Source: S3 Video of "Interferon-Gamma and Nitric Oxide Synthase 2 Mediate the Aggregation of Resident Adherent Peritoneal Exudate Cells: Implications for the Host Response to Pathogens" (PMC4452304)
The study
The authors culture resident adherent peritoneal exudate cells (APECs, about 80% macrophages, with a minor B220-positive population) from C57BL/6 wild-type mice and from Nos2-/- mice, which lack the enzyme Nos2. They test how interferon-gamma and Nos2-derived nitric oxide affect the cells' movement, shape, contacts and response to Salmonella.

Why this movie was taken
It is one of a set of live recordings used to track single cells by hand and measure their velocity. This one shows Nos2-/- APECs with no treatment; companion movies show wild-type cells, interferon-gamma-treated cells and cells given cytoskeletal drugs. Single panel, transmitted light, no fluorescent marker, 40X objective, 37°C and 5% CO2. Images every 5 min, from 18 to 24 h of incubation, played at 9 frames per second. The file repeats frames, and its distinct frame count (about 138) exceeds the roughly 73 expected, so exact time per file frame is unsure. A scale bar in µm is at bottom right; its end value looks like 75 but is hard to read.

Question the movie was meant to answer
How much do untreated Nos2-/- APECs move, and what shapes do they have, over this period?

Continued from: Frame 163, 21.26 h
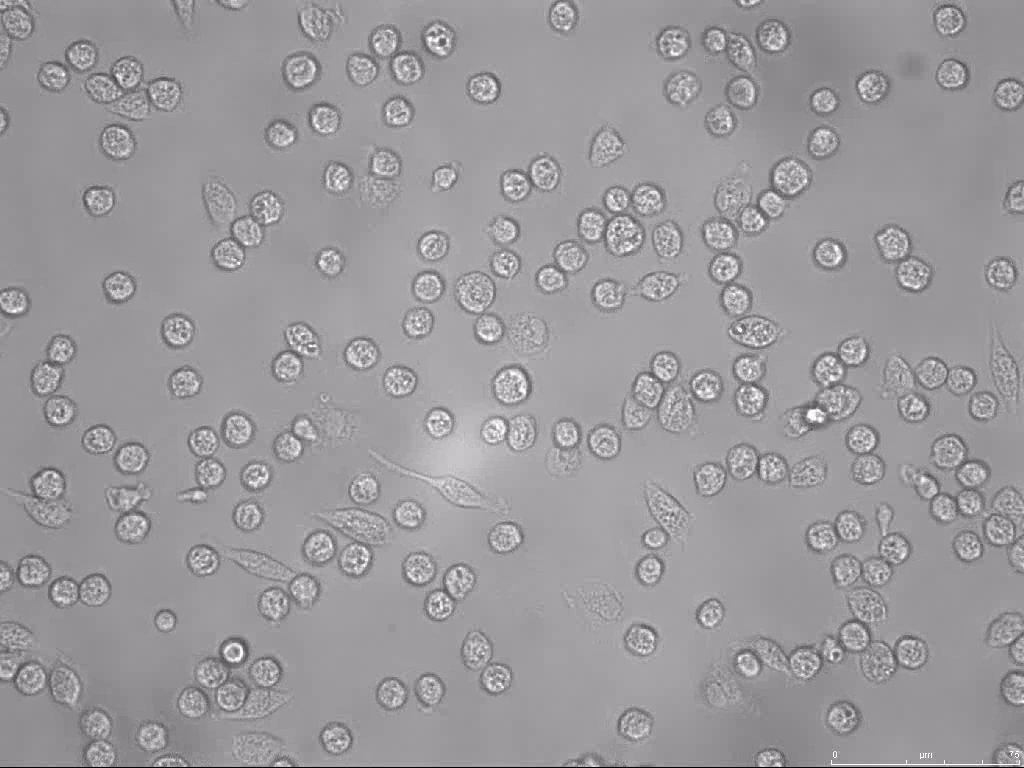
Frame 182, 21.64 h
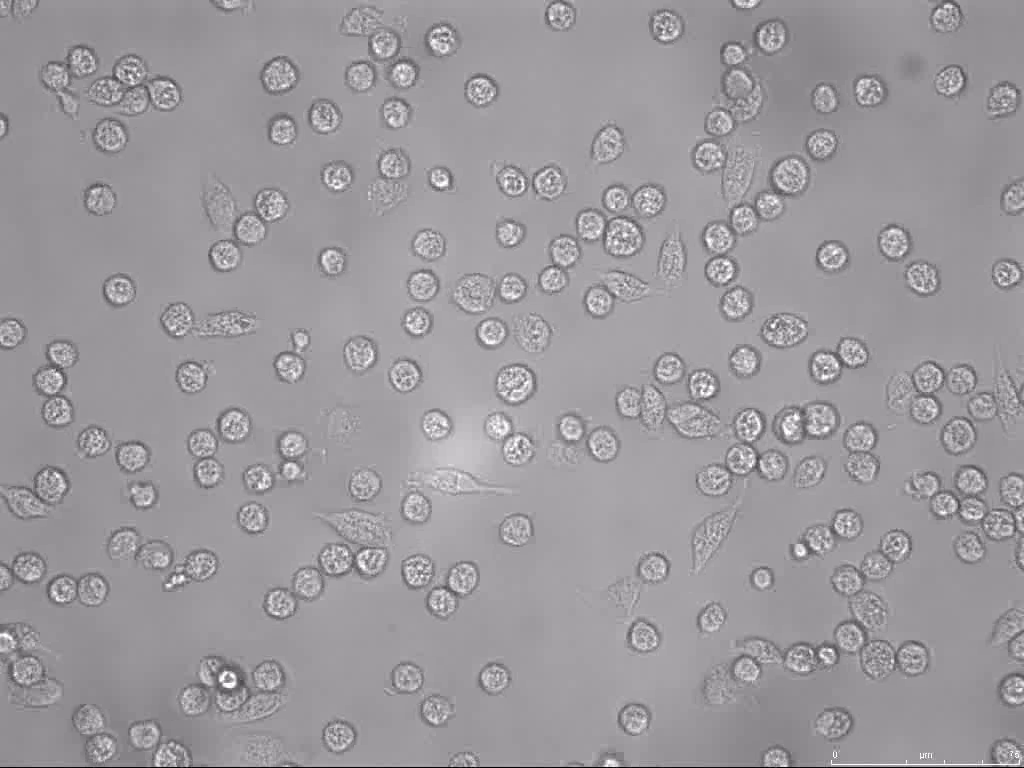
The Nos2-/- macrophages appear to engulf the refractile body, alongside their usual crawling. Within one recorded step it is gone from between its two spread cells, and the cell on one side is left larger. A bright patch then sits inside that cell's outline and recurs in several later recordings as both cells round up and thicken side by side. This fits uptake of a dying cell, probably by actin-driven phagocytosis, although overlap cannot be excluded in transmitted light and no marker confirms death. A second refractile body at lower left stays outside its neighbours, dark rim intact.

The long-tailed spindle below centre holds its tail for several recordings. It then loses the tail within about one step, shifts its body back toward it and trails a thin process from the opposite end. Its tail was therefore probably an anchored adhesion that pulled the body back, and little net travel results.

Others do gain ground. A cell left of centre elongates and travels about two cell widths, mostly early, then slows against a round neighbour. Near the upper chain, a round cell moves stepwise about two widths and stops beside a spread cell that is thinning into a strip. Most compact cells barely move.

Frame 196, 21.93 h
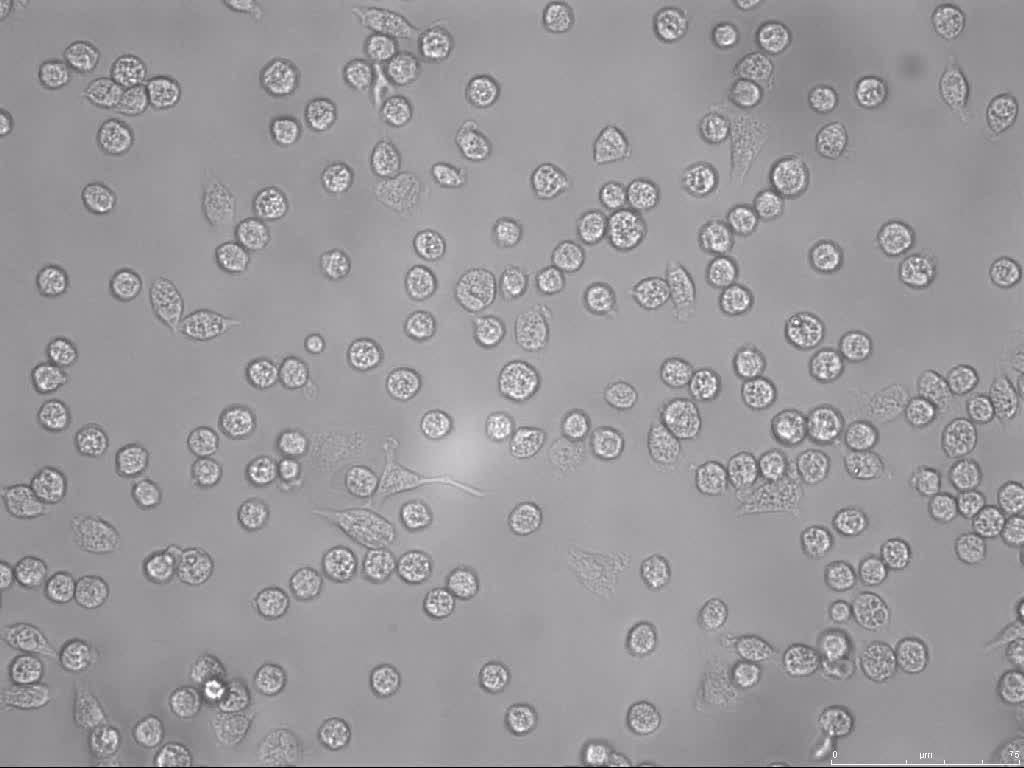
The Nos2-/- cells' fast, small subset now shows motion that drift cannot easily explain. On the left, one leaves a round neighbour, crosses to another about two cell widths away, then changes shape and returns to the first group. Such a reversal among nearly still cells supports active crawling with brief adhesions. A second, thin and elongated, apparently travels from the upper-left cluster and wedges into the group at the top, probably a leukocyte other than a macrophage.

Larger cells still cycle between release and settling. A cell at the left edge elongates, crawls over a cell width and rounds up by the end. Near the centre, another leaves its round partner, stretches and moves similarly. The tapered cell right of centre advances, then fans out beneath a row of round cells.

The spindle below centre instead broadens into a triangle with three processes, its body moving about a cell width. Competing protrusions or anchored adhesions probably divide its polarity. Most compact cells barely move.

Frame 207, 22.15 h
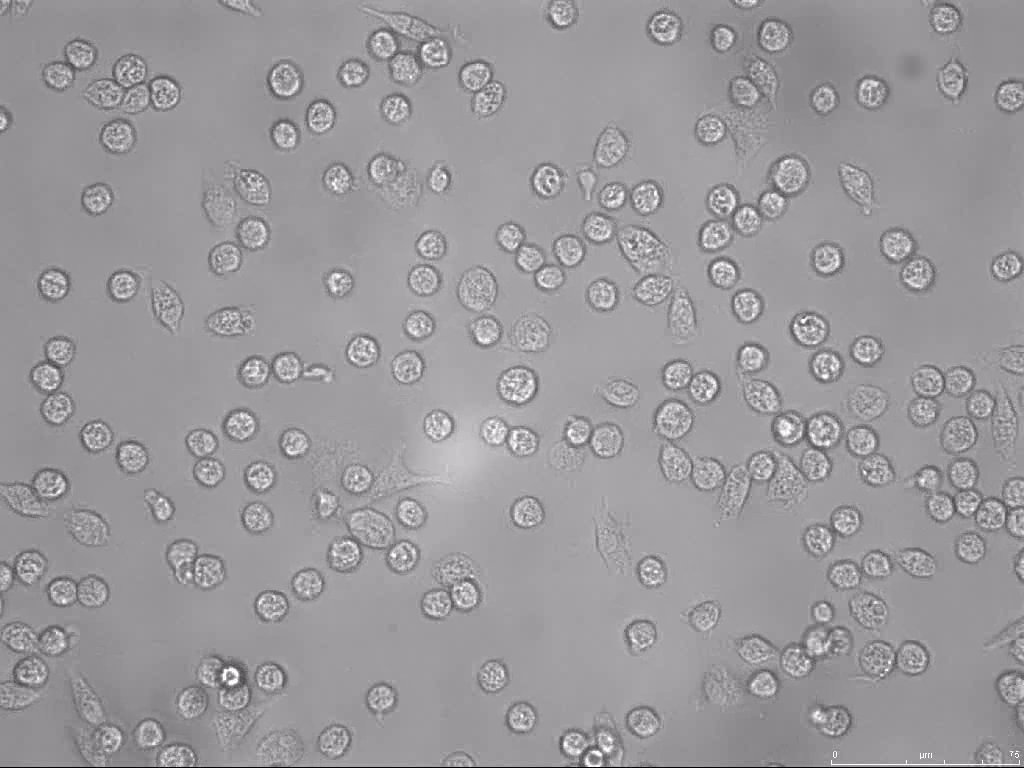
The small subset of Nos2-/- cells now alternates travel with lingering at contacts. The thin cell wedged into the top group slips out below it, passes a flat cell and reaches the oval cell above centre, about seven macrophage widths away in four recordings, roughly 30 µm per recording. Left of centre, another leaves its round partner, covers about one and a half widths within a recorded step, then stays by the tailed spindle, repeatedly changing shape. A tiny round cell nearby stretches and ends as a thin strip against another neighbour. Such behaviour fits amoeboid crawling interrupted by brief adhesion.

The cell that probably took up the refractile body now holds a bright, round inclusion, with its own cytoplasm pushed to one side, as expected of a large phagosome.

Larger cells mainly change adhesion. A big compact cell above centre flattens late and contacts a spread cell below, while the left tip-to-tip spindles separate late as one loses its tail. The tailed spindle becomes oval almost in place. Its three-pronged neighbour shortens its longest process and spreads, suggesting retraction is resolving its competing fronts without much travel. A tailed cell at upper right elongates and moves over a cell width, mostly early. Most compact cells barely move.

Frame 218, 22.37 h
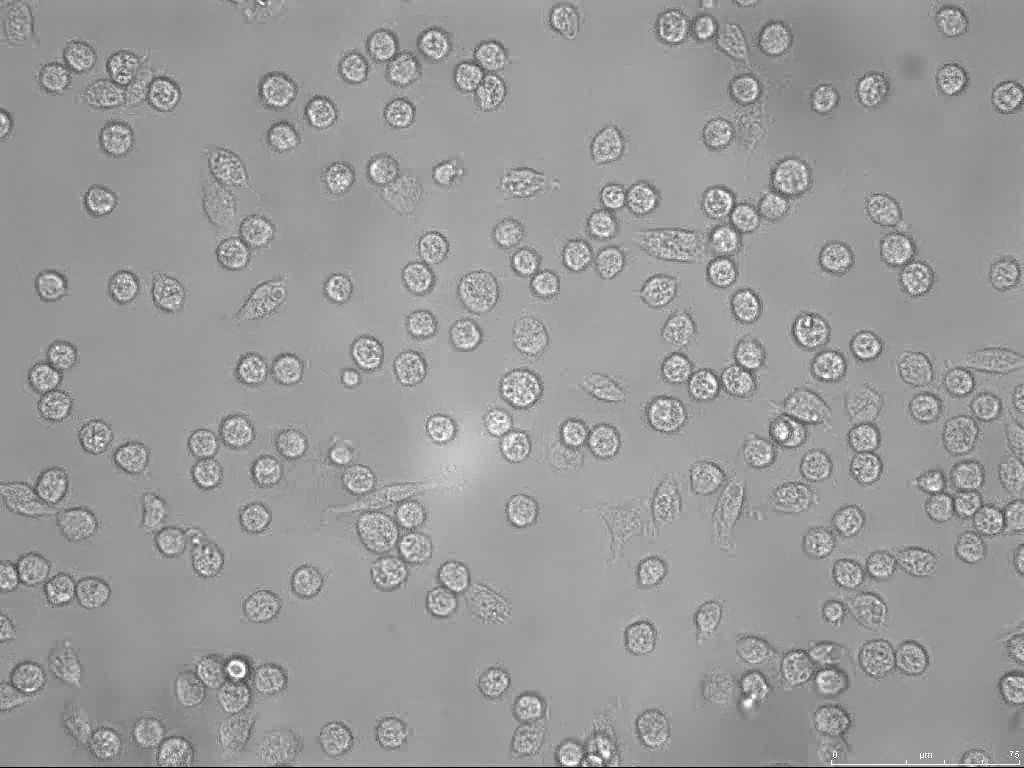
The Nos2-/- cells' smaller subset again supplies the fast travel. The thin, tailed cell by the oval cell above centre slips past it, covers nearly five macrophage widths in two recordings and reaches a round cell at the top, beside which it can no longer be told apart. Its changing shape and brief contacts among nearly still neighbours favour amoeboid crawling, probably by a lymphocyte or other minor leukocyte.

Larger cells keep exchanging polarity and contact. The three-pronged cell becomes a thin bipolar spindle early, supporting the idea that retraction resolves competing fronts. The top spindle shortens as it advances about two widths, then rounds up beside a pair. Near the centre, one spread cell stretches sideways to reach a chain of round cells while losing its lower neighbour.

Below right, a flat cell fans out processes as another crawls about one width toward it; they touch at the end. Nearby, a large round cell flattens within the last step, probably through rapid adhesion-supported protrusion, against the cell carrying the bright inclusion. Most compact cells barely move.

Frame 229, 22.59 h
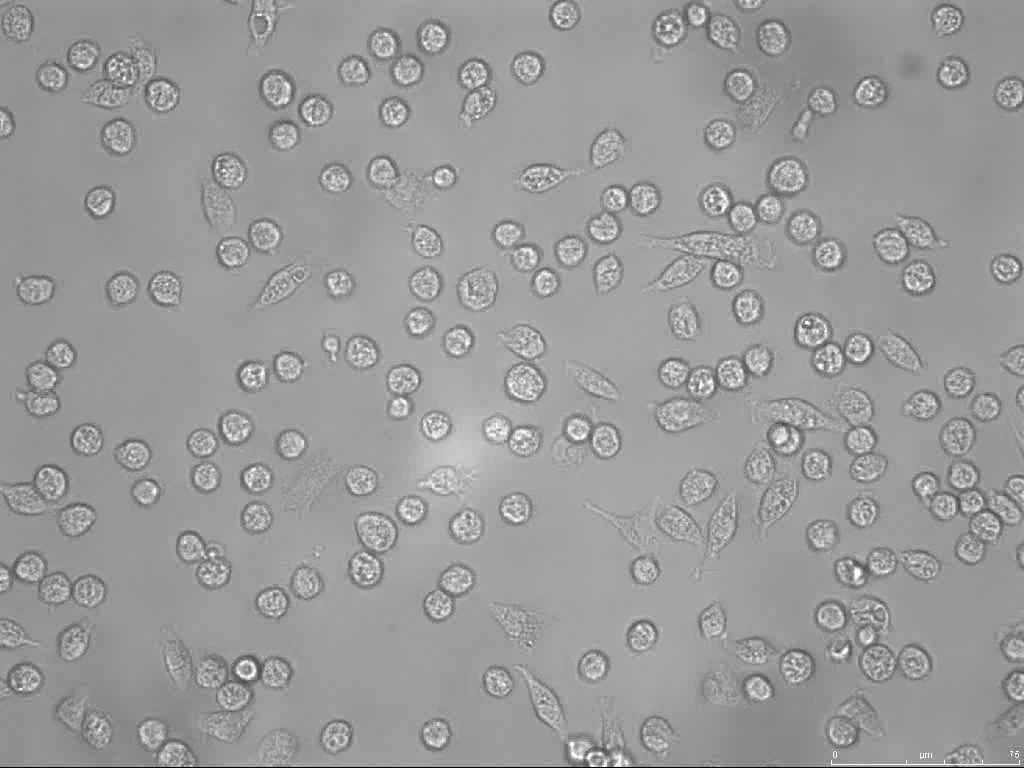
The Nos2-/- cells use opposite ends of one cycle here: late tail release in some, fresh polarisation in others. The long spindle below centre stays stretched for most of the interval, then loses its tail as its body shifts over a cell width to the other end, where fine protrusions fan out. Rear adhesions probably give way under myosin tension.

The fan-shaped cell right of centre narrows to one long process while holding its neighbour, again suggesting that one front outcompetes the others. Beside it a teardrop cell turns and lengthens gradually. A large round cell nearby flattens over the last two steps.

At the central chain, the spread cell extends past a round neighbour and the chain opens; one round cell apparently ends up farther right. Near the bottom, a pair parts: the round member moves about two widths while its partner becomes a spindle, so a round cell can outpace an elongated one. Most compact cells barely move.

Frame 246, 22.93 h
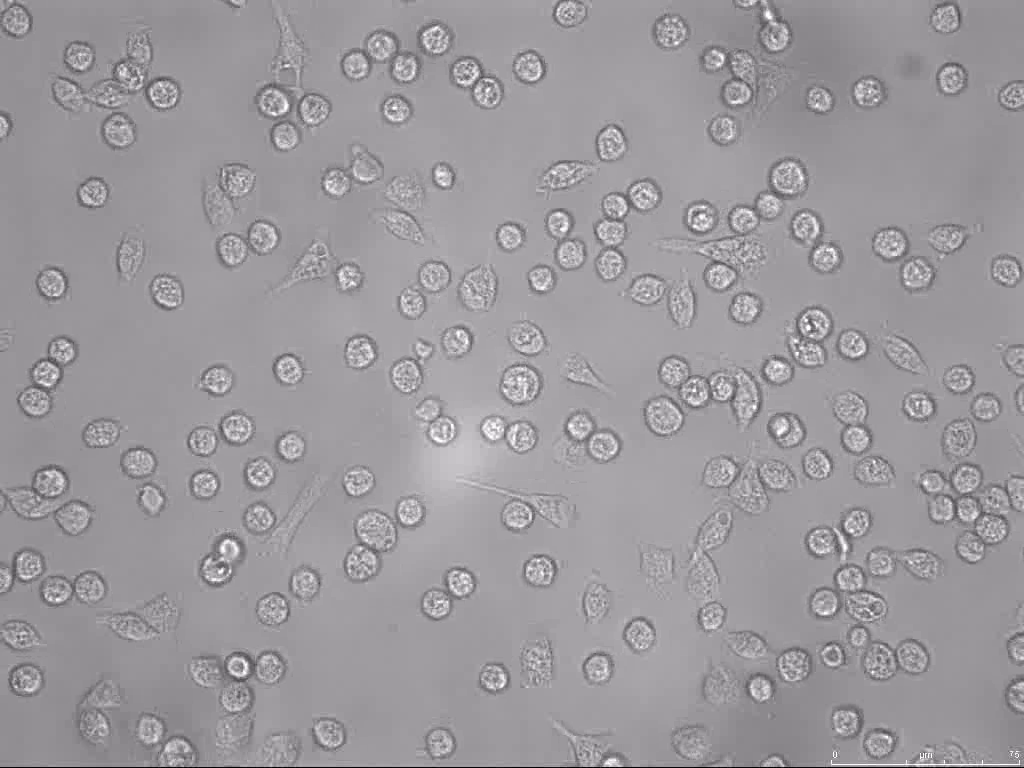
The Nos2-/- cells run the release, crawl and settle cycle quickly: one completes most of it here. The long-process spindle right of centre contracts to an oval within a step, shifts toward the chain of round cells and becomes dark-rimmed. It then flattens abruptly, wedges into the chain and ends as a spindle among its members. Its rounding is thus part of relocation, not a sign of inactivity.

Below centre, the cell that had fanned out first becomes oval, then polarises late. Its body moves about three widths past a round cell while a long, thin tail stays behind, again consistent with slow rear release. To the right, another spindle broadens, then drives a narrow front between two cells; its spread neighbour loses its long process and becomes polygonal.

At the top, a cell extends a forked process to a round pair, and on the left a round cell turns into a spindle. Most compact cells barely move.

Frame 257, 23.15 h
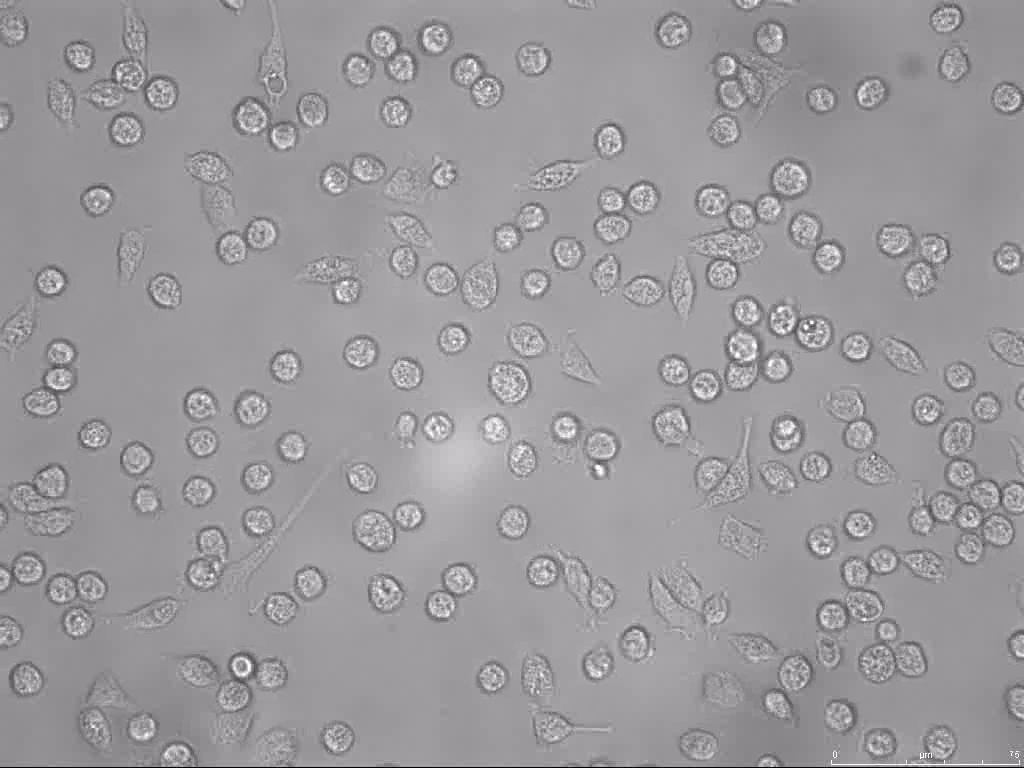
The Nos2-/- cells again show the two ends of a crawl. The long-tailed cell below centre drives its body about two round-cell widths away while the tail stays attached beyond a round cell. It reaches a spread neighbour, and only then does the tail shorten and disappear, so forward traction continues well before the rear lets go. The long spindle to its left is still in the stretching phase: its body shifts toward a round cell as the tail thins behind it.

The fanned cell right of centre pushes out one long process early and keeps it, with little body movement. The linked pair below it separates; the upper member becomes polygonal, while the lower lies against a spread cell that has moved alongside. Above, the cell wedged into the chain rounds up again, and the chain rearranges.

A small irregular cell apparently skirts the large central cell and stops below a round one several widths away, consistent with amoeboid travel. Most compact cells barely move.

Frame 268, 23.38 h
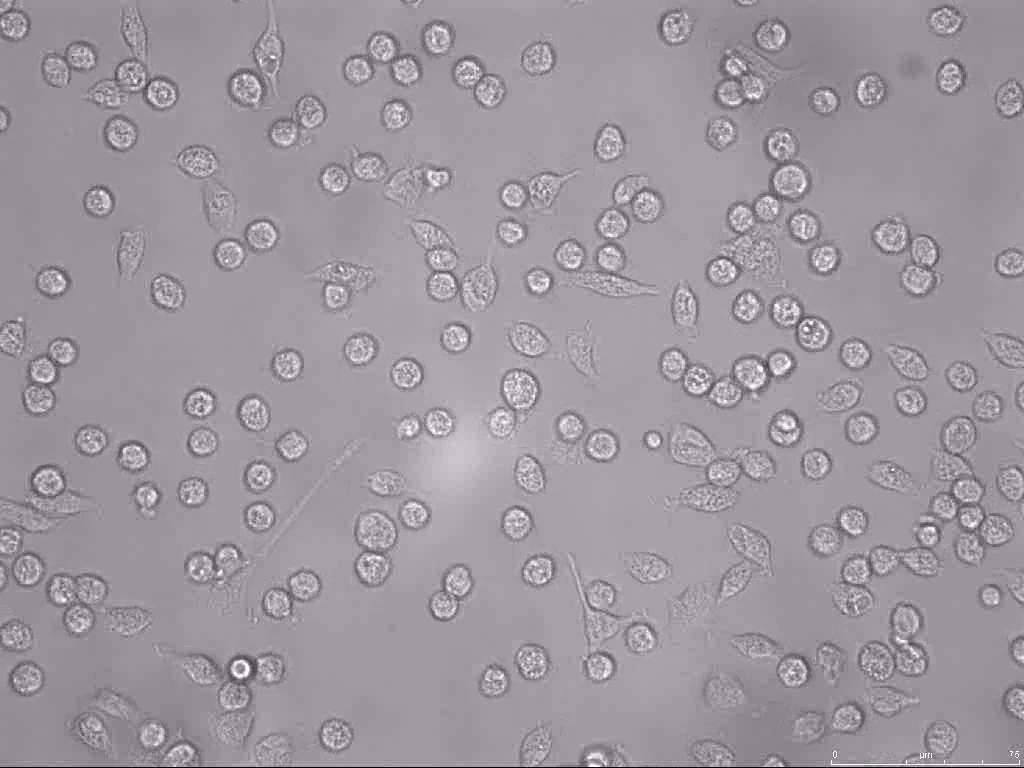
The Nos2-/- cells switch quickly between contraction and spreading, and several lose polarity without much travel. The tall spindle right of centre drops its long upper process within one step, then re-forms as a spindle lying crosswise, as expected if a distant adhesion fails under myosin tension and a new front forms. The tailed cell near the bottom also loses its tail abruptly. Close by, a triangular cell's body moves about a cell width while a long process stays behind, consistent with late rear release.

In the chain of round cells, an elongated cell flattens into a broad, ragged sheet, probably through protrusion on several sides. A round member leaves and moves stepwise around the large round cell. To their left, one oval cell rounds up, while its neighbour stretches late into a long spindle beneath round cells.

The long-tailed spindle below left of centre remains stretched, so its adhesions hold. The small irregular cell leaves the round neighbour it had reached, covers under two widths as a two-lobed shape, then rounds up and stays put for several recordings, so fast cells too alternate between moving and resting. Most compact cells barely move.

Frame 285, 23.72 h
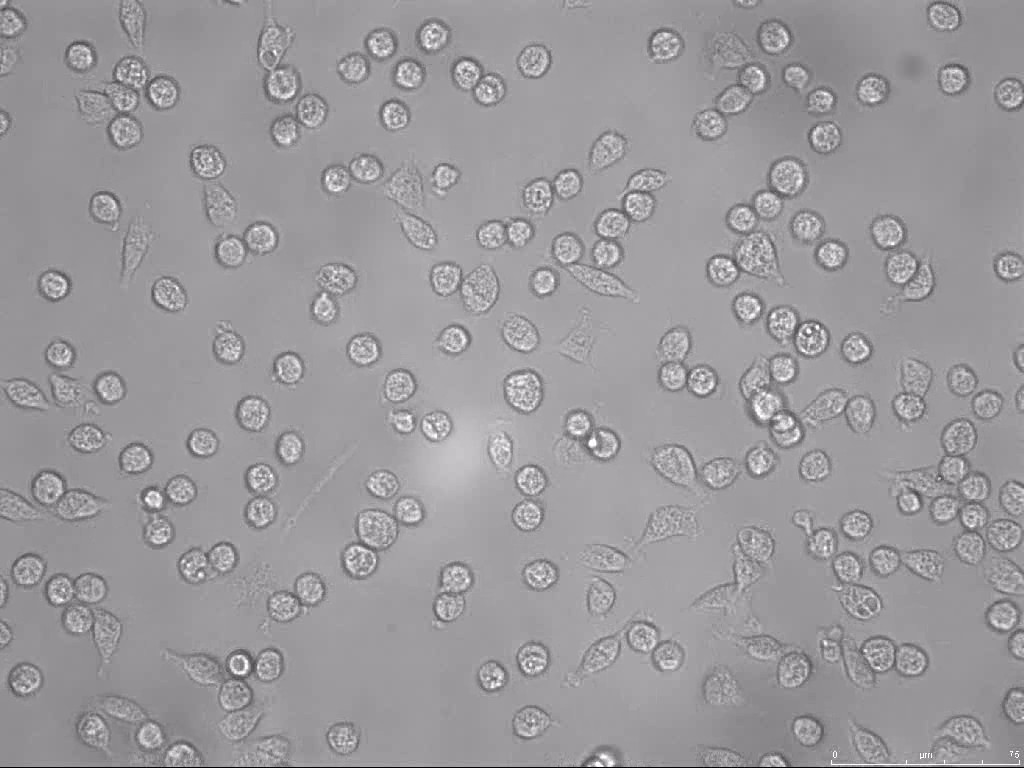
The Nos2-/- cells resolve broad, unpolarised spreading by contraction: the ragged sheet beside the round-cell chain narrows to a teardrop and, without travelling, thickens into a dark-rimmed cell, its tail shortening. This happens over several recordings, so it looks like coordinated edge retraction rather than adhesion failure. A triangular cell below centre also loses its long process, ending as a spindle against a round pair.

Round cells remain mobile. One leaves the tailed cell above centre, arcs around it with a brief reversal, and settles on its other side while staying nearly round, favouring crawling. The chain of five opens as its large member moves down onto the cell with the bright inclusion and a flattened neighbour; it becomes bright as it overlaps them in depth, probably climbing onto them, and is still stacked there at the end.

Below left of centre, the distal tail stays put while its link to the flattened body disappears, suggesting breakage or extreme thinning. The small rounded cell becomes irregular again, skirts a round pair and then returns to the neighbours it had visited before, a loop that favours active crawling. Most compact cells barely move.

